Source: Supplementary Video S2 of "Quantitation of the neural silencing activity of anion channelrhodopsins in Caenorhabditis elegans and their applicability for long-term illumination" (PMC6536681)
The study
The authors express the light-gated anion channelrhodopsins GtACR1 and GtACR2, from the alga Guillardia theta, in the neurons of the nematode Caenorhabditis elegans, and measure how light affects the behaviour of freely moving worms. These opsins need the cofactor all-trans retinal (ATR) to respond to light.

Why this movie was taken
It is the no-ATR condition, to be compared with a similar movie of worms given ATR. Left panel: a worm expressing ACR1-eGFP ("ACR1 without ATR"). Right panel: a worm expressing ACR2-eGFP ("ACR2 without ATR"). Expression is driven by the pan-neuronal F25B3.3 promoter. Both worms also carry the rol-6d marker, which gives a Roller phenotype. The images are grey-scale camera views of the whole worm; eGFP is not displayed as a colour. Light pulses of 10 s were applied: green (520 ± 10 nm, 2.6×10^-3 mW/mm2) for ACR1 and blue (460 ± 10 nm, 7.1×10^-3 mW/mm2) for ACR2. A label in each panel gives the light state. The printed clocks run from 0 to about 20.2 s. No scale is given.

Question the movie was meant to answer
Without added ATR, does the worms' locomotion differ between light off and light on, and is it the same for the two opsins?

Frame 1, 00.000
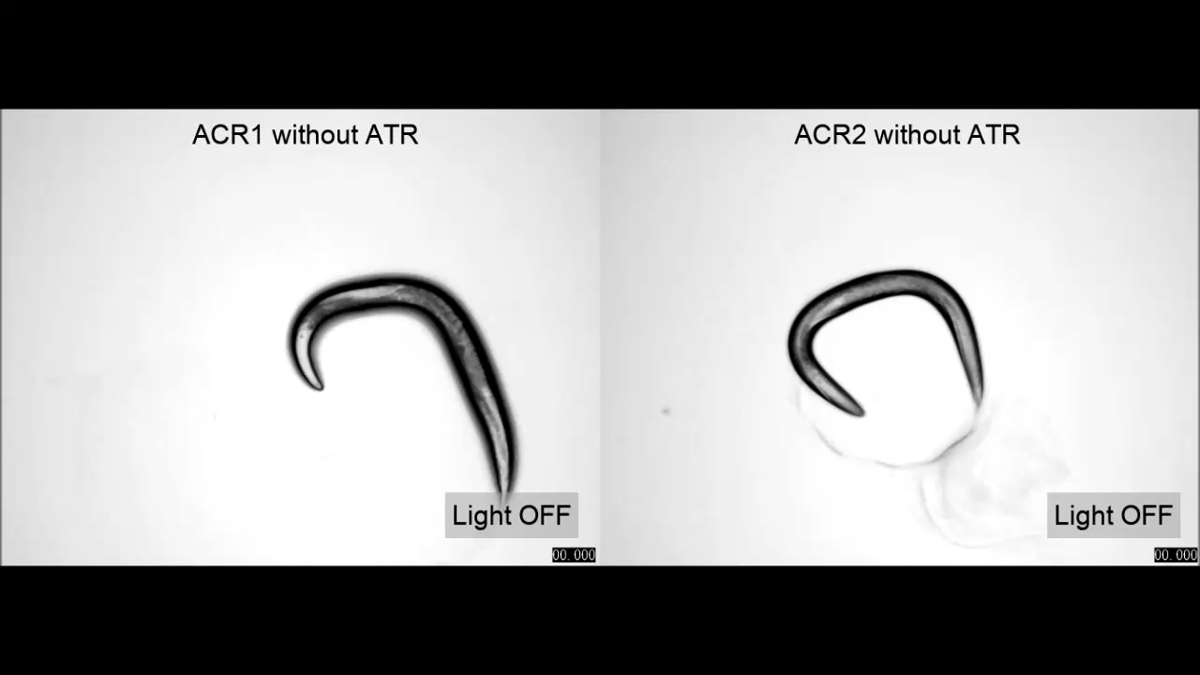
Each worm moves by alternating contraction of its body-wall muscles: cholinergic motor neurons excite one side while GABAergic neurons relax the opposite side, and head circuits and command interneurons set the direction. The rol-6d collagen mutation twists the cuticle and the muscle attached to it, so Rollers turn about their long axis and tend to circle rather than follow a sinusoidal path.

Nearly all neurons should carry ACR1 or ACR2. With retinal bound, light would open these channels, and the anion conductance would probably shunt or hyperpolarise the neurons and stop movement. Worms make too little retinal of their own, so without ATR the opsins should stay mostly non-functional. The movie therefore tests whether light alone alters crawling, for example through the native photoreceptor LITE-1, which mediates avoidance of short wavelengths, including blue.

Before any pulse, both animals are deeply bent to one side. A bent posture alone does not prove active muscle, because in the companion movie ATR-fed worms arrested by light also stay bent; only movement can show that the circuits are running. In the ACR1 worm, the clear pharyngeal region ahead of the darker intestine marks the curled end as the head. The ACR2 worm is bent into an open ring beside a curved track, consistent with earlier Roller circling. Speed cannot be judged from one frame.

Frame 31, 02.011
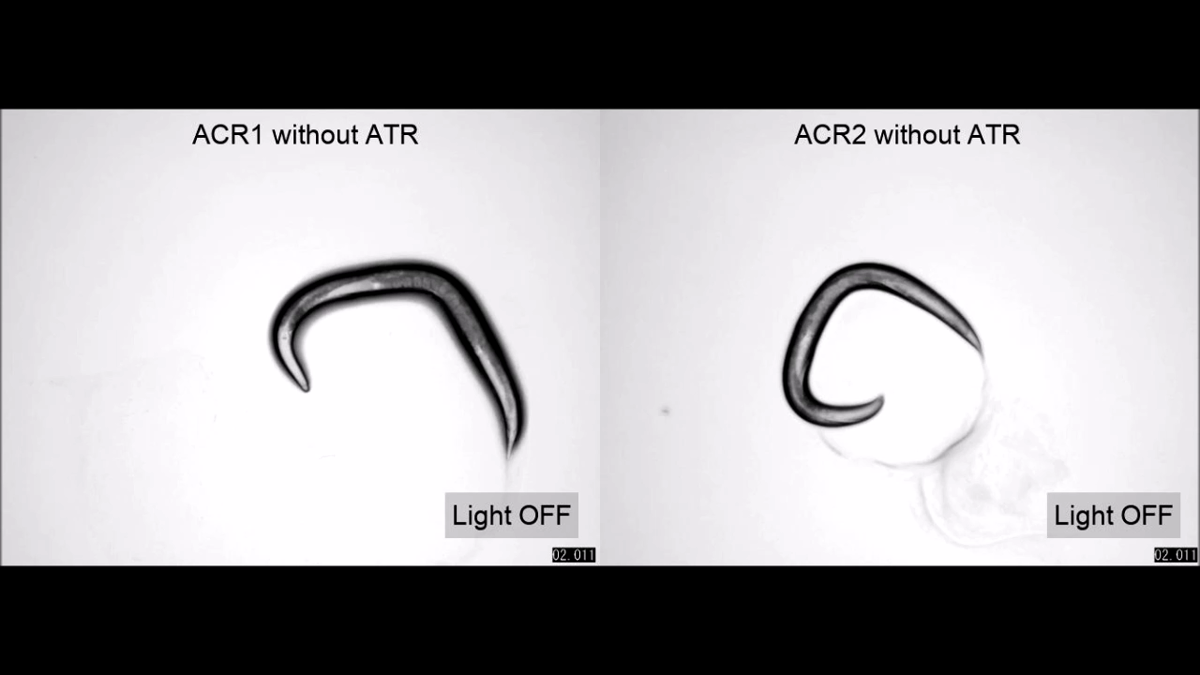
Both worms are crawling forward before any light, so their motor circuits work despite pan-neuronal opsin expression. In the ACR1 worm, roughly three bends pass in turn from near the head through mid-body toward the tail, one about every 0.7 s, while the head alternately curls and extends and the tail is drawn forward. Head-to-tail waves fit the forward circuit, in which AVB command interneurons and B-type motor neurons are known to act, with proprioception passing each bend backward. The bends run tailward at about 0.6 body lengths per second, yet the tail advances only about a tenth of a body length in 2 s, so much of each wave probably slips.

The ACR2 worm also passes bends toward its trailing end, at a slower cadence of about one per 1.0-1.3 s. That end leaves the curved track while the inner end leads into the ring, which identifies it as the head and shows active Roller circling.

Individual bends travel in both animals, and only the overall curvature to one side persists. This is the light-off baseline for both opsins.

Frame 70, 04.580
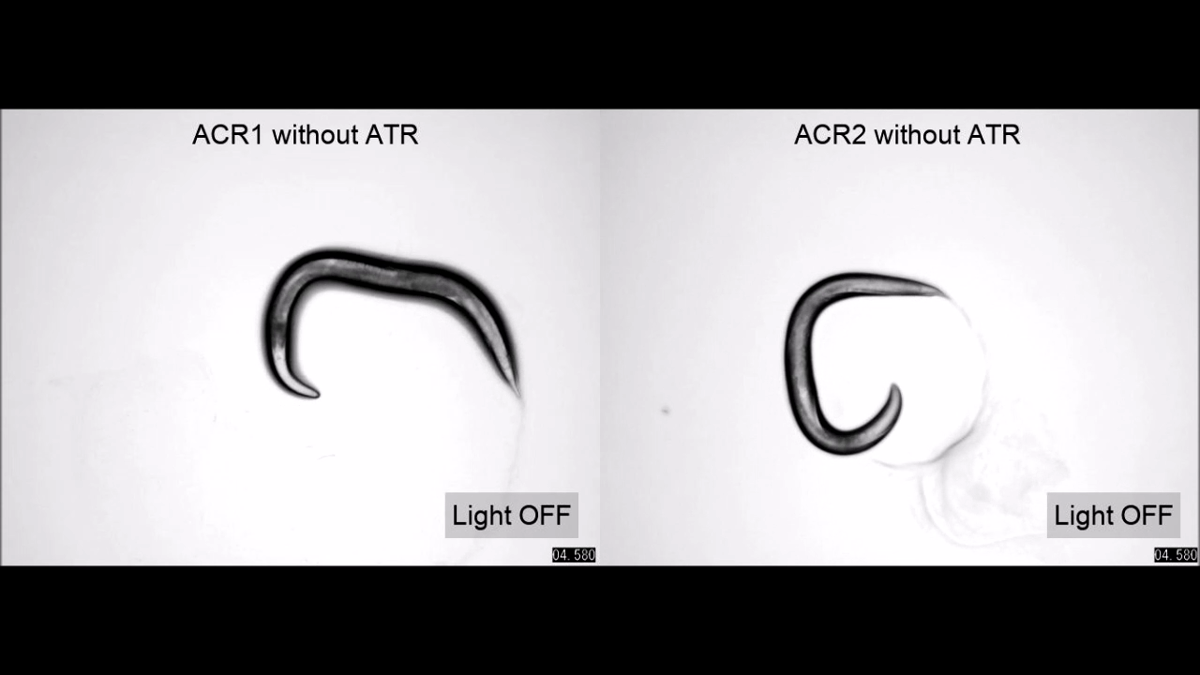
Still in the dark, both worms keep crawling forward, so the forward circuit is active without visible pauses or reversals. In the ACR1 worm, new bends form behind the head and travel toward the tail, reaching the posterior in under a second. The body slides along its curved path and the tail leaves a faint track behind it.

The ACR2 worm moves farther round its ring: its tail withdraws from the old track, while its head repeatedly curls tightly and extends. Those sweeps probably reflect alternating head motor neuron activity, which starts each body bend.

Both worms curve in the same sense, as expected if their shared rol-6d cuticle twist, rather than either opsin, sets the turning bias. The clear strip beside the ACR1 worm's anterior intestine becomes hard to see by the end, perhaps because the body is rolling. This steady crawling is a usable pre-light reference for each animal.

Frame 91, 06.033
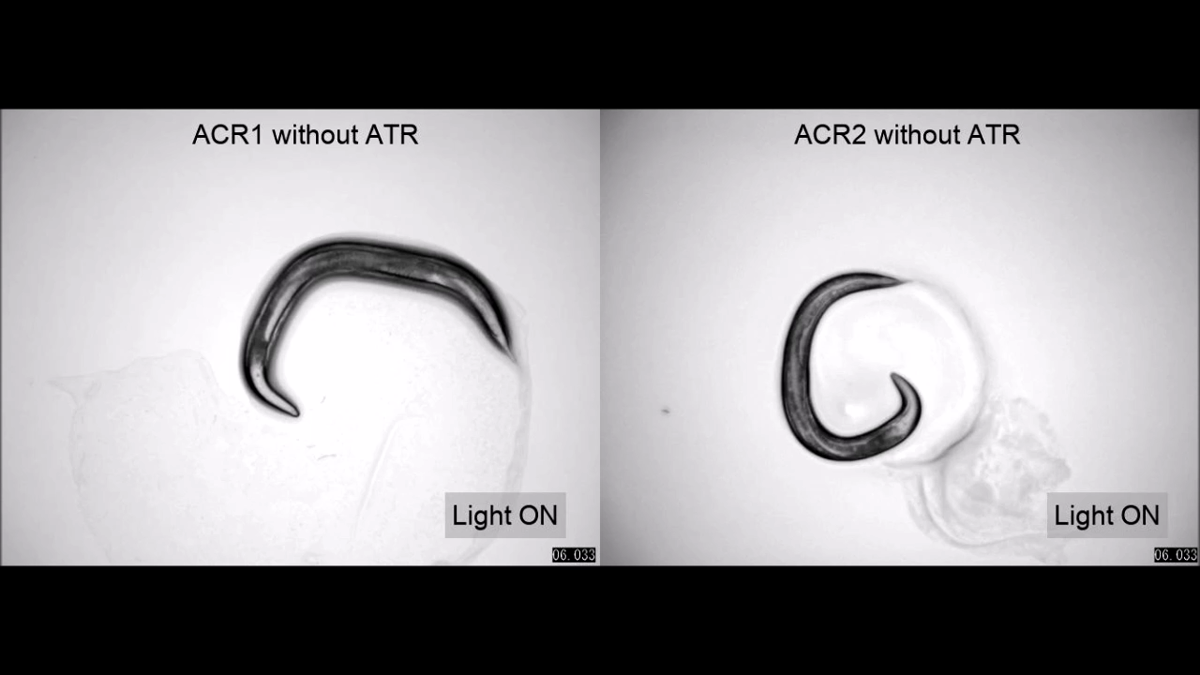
Both worms keep crawling as the light comes on, so the forward circuit is still driving the body wall through roughly the first half second of the pulse. In the ACR1 worm, a mid-body bend passes toward the tail while a fresh bend forms behind the head. The head had straightened just before the light and then curls again. The ACR2 worm's angular mid-body bend rounds out, its head sweeps inward, and its tail draws forward along the ring.

Neither worm freezes or reverses. In the companion movie, both ATR-fed worms slow within a few tenths of a second of illumination and are almost motionless by about 0.6 s. The undiminished movement here therefore already points to largely non-functional opsins, though half a second is close to the limit of that comparison and a slower effect remains possible. An immediate LITE-1 escape response to blue is not evident either.

The darker background and sharper tracks are illumination effects. The ACR1 worm's clear strip is visible again, so its earlier fading was temporary, as back-and-forth rolling could produce.

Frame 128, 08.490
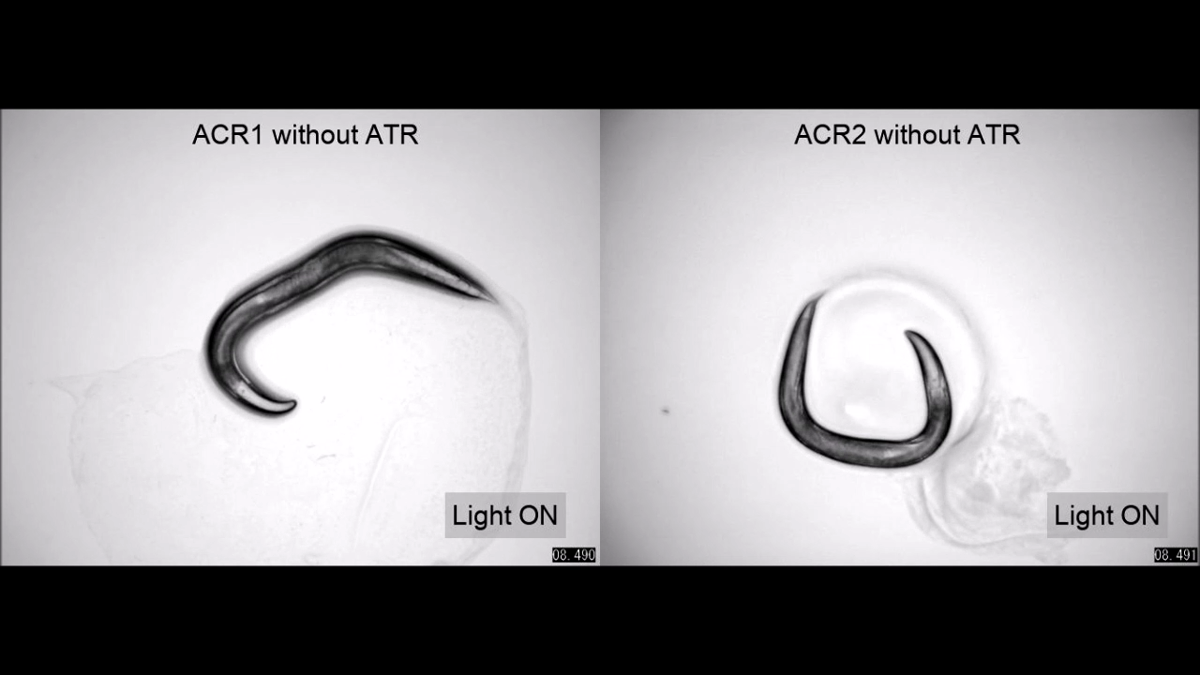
The forward circuit keeps running about three seconds into the pulse, so any slower opsin effect has not become visible on this timescale either. In the ACR1 worm, head motor neurons still alternate the head between tight curl and full extension, and successive bends form behind the head and travel through the mid-body toward the tail. The tail is drawn forward by roughly a tenth to a seventh of a body length. The ACR2 worm progresses farther around its ring, by about a fifth of a body length, its tail leaving another stretch of track while its head opens from a curl. Its bends pass about every 0.8-1.0 s, no slower than in the dark.

This is far from the effect of working channels: in the companion movie, ATR-fed worms under the same light are by now rigidly still, holding one fixed bend from head to tail. The continued waves fit mostly retinal-free opsins, although one worm per opsin is shown.

The ACR2 worm also shows no reversal in blue light. LITE-1 escape is typically evoked at around 1 mW/mm2 (PMC12135013), over a hundred times brighter than here, so this dose is probably too weak to drive it.

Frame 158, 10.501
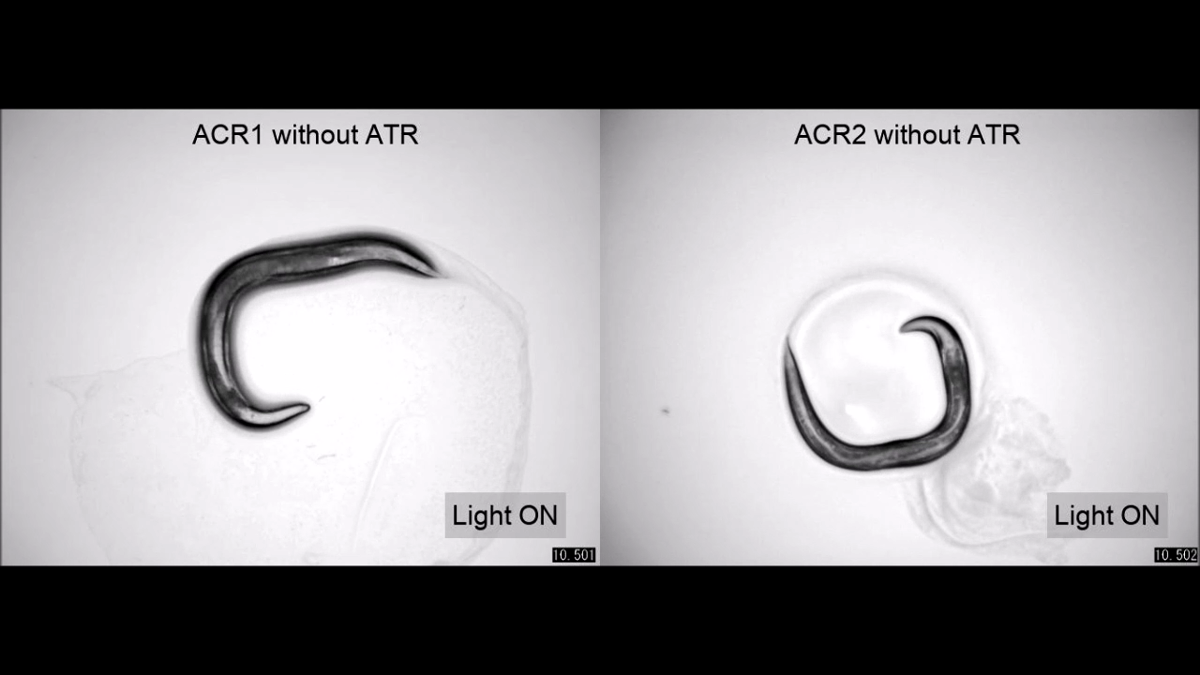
The two worms begin to differ about four to five seconds into the pulse: the ACR1 worm keeps its wave train, while the ACR2 worm's body wave slows sharply. In the ACR1 worm, mid-body bends keep travelling to the posterior and being replaced every 0.7-1.0 s, slightly slower than in the dark, and the tail moves forward about a seventh of a body length. Motor neurons and muscle are still handing activity from segment to segment.

The ACR2 worm advances at first, then from about 9.5 s its mid-body and tail nearly hold their shape while its head extends and curls again. The body begins to round out after about 10.2 s, but its movement is still well below the dark level at 10.5 s. The retained bend says little about muscle activity, since ATR-fed worms arrested by light also keep their bends. What argues against that kind of arrest is that the head keeps sweeping and that the slowing starts about four seconds after light onset, whereas ATR-fed worms stop within about 0.6 s. This could be a spontaneous pause in wave propagation; a weak opsin effect from trace retinal or a slow response to blue light remains possible. One slowing in one animal cannot separate these explanations.

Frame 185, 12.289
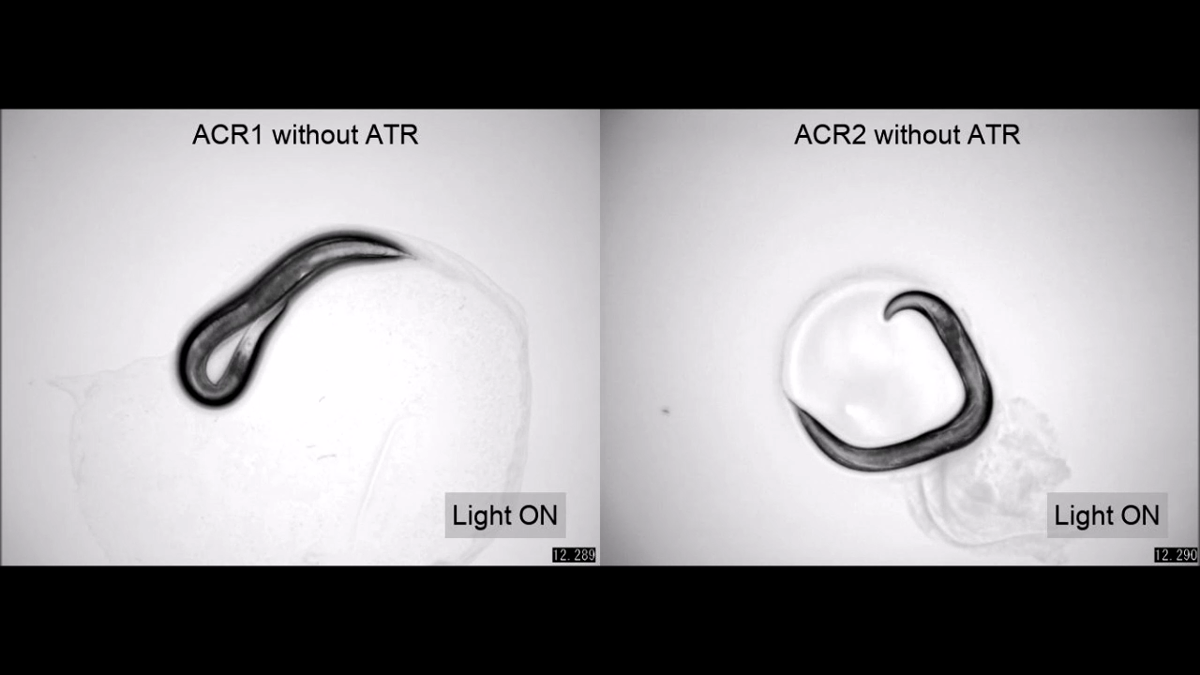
The ACR1 worm's head and neck muscles now bend the body much more deeply than before, nearly seven seconds into the pulse, so strong, coordinated excitation persists. Its head curls, extends near 11.7 s, then coils until its tip meets its own body by about 12.2 s, closing a loop resembling an omega bend. A mid-body bend also passes rearward and a new one replaces it, yet the tail stays nearly in place until about 11.7 s. That wave probably slips before the body pulls forward.

In wild-type worms, omega bends reorient the animal, often after a reversal; none precedes this one. It may be spontaneous steering exaggerated by the Roller twist, or a response to light. One event cannot decide, but it is the opposite of the fixed posture of light-arrested, ATR-fed worms.

The ACR2 worm resumes circling under blue light: its head opens and curls again, bends move backward, and its tail advances along the ring by about a sixth of a body length. The hold was therefore not a lasting arrest. The wave does not regain its former pace, however: successive mid-body bends are now about 1.5-1.9 s apart, compared with 1.0-1.3 s in the dark.

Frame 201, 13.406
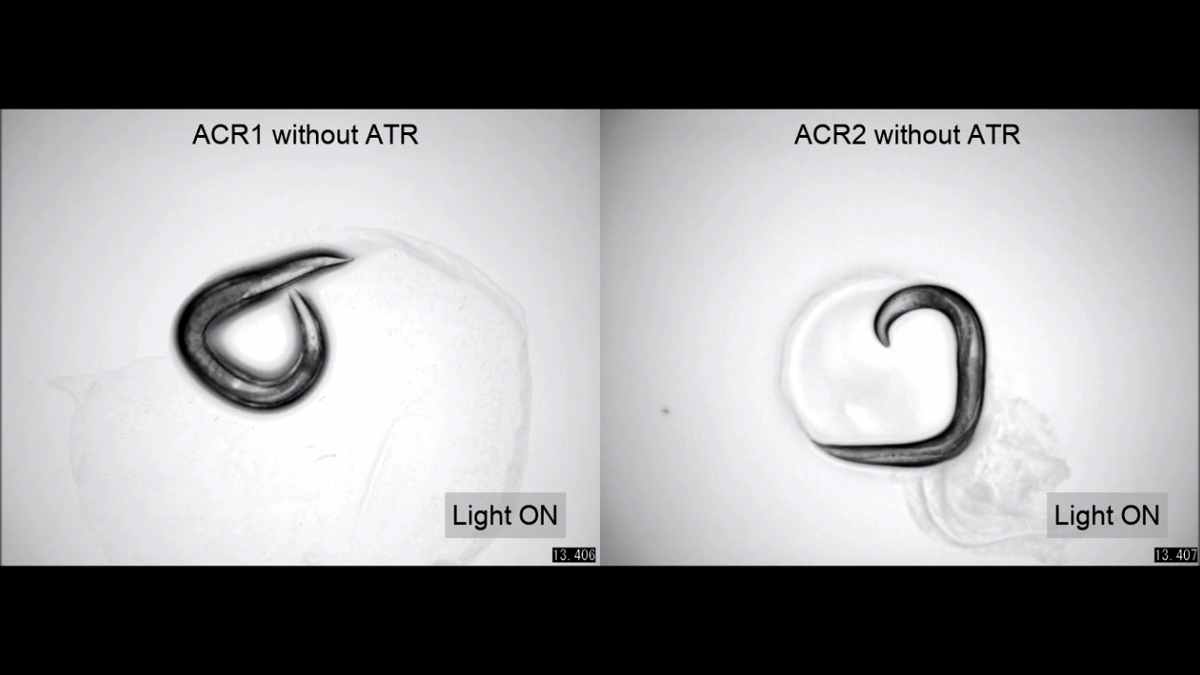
The ACR1 worm's head and neck muscles keep working against its own body, and the loop then opens in one quick movement about 7.5 s into the pulse. Until about 12.85 s the head stays pressed against the body while the neck bows outward; within roughly 0.2 s the front half swings free into a round arc. Renewed muscle activity, perhaps with elastic recoil of the bent cuticle once surface adhesion gave way, probably explains this speed. The worm stays bent and its tail slides forward by about a seventh of a body length, so release is not collapse. The head still points back toward the tail, so a completed omega reorientation is not evident; an exaggerated Roller curl now seems at least as likely.

In the ACR2 worm, the angular mid-body bend moves toward the tail, which straightens and advances, until about 12.7 s. The body then holds almost the same shape until about 13.3 s, a second near-stop in blue light, while the head slowly hooks further inward; the body starts to move again by the last frame. The head's continued movement shows that motor output has not ceased, so the stop is again limited mainly to the body wave. Neither worm reverses.

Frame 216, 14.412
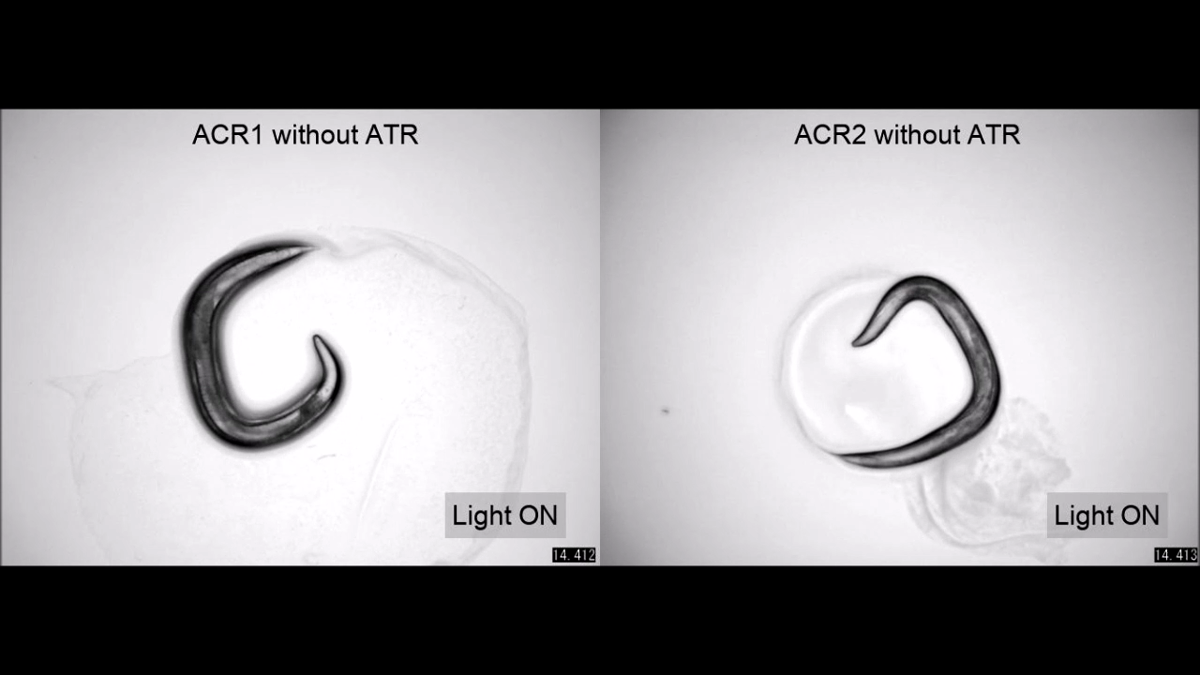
The ACR1 worm has returned to ordinary forward propulsion nearly nine seconds into the pulse, so the deep coil was a transient steering movement and not a lasting change of state. The bend at mid-body travels to the posterior by about 13.85 s, a second bend formed farther forward takes its place by about 14.1 s and then moves tailward too, and another forms behind the neck. The head straightens and then curls again. The tail slides forward by nearly a tenth of a body length, while the arc between head and tail widens. This renewed wave train, back at about 0.7 s per bend, shows that muscle drive, beyond any elastic recoil, sustains the opening. The worm keeps its original turning sense, which further weakens the omega-turn reading and favours an exaggerated Roller curl.

The ACR2 worm leaves its second near-stop while blue light is still on: its mid-body bend moves rearward and its tail advances, though less far, while its head uncurls. Near the end of the pulse neither worm is arrested, but the ACR2 worm's bends now come about 1.6 s apart, so its wave remains slower than in the dark. A cumulative effect of light and a spontaneous change of pace are both still open for this animal.

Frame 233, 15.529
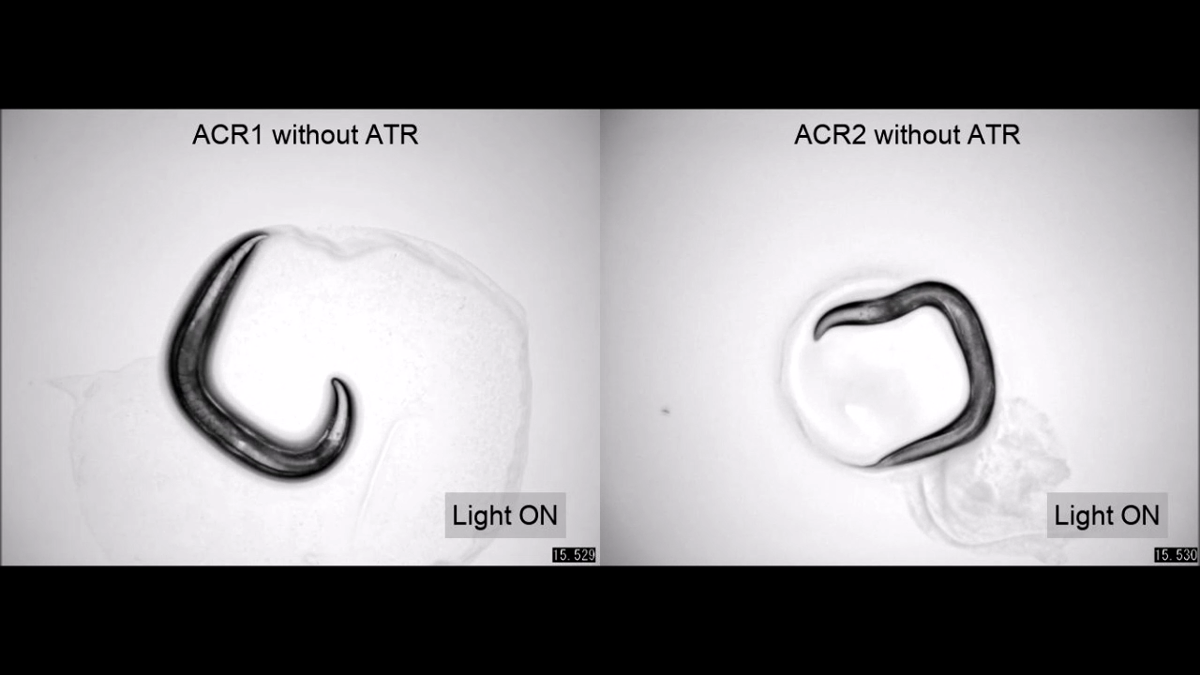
At the end of the 10 s pulse, both worms' head circuits still drive muscles on both sides, but only the ACR1 worm's body wave keeps its pace. In the ACR1 worm, the head uncurls, bends outward against the overall curve by about 15.0-15.1 s, then curls inward again by 15.5 s. The outward bend is followed by a straighter stretch that moves from the neck toward mid-body, between two inward bends also travelling tailward. The body wave probably alternates sides as in ordinary crawling, but the Roller bias flattens its outward phase into straight segments. Its tail advances by nearly a tenth of a body length.

The ACR2 worm's head also reaches outward to the rim of its ring before its tip hooks inward, but behind the neck its body keeps almost the same shape from about 14.6 s to the end, and its tail advances only about a twentieth of a body length. This is its third near-stop under blue light. Head motor neurons are evidently active while wave propagation along the body stalls, unlike in ATR-fed worms, where the head stops as well. A pause in the forward circuit could produce this; a weak inhibition of the body motor neurons cannot be excluded. Neither worm reverses, and neither is completely paralysed.

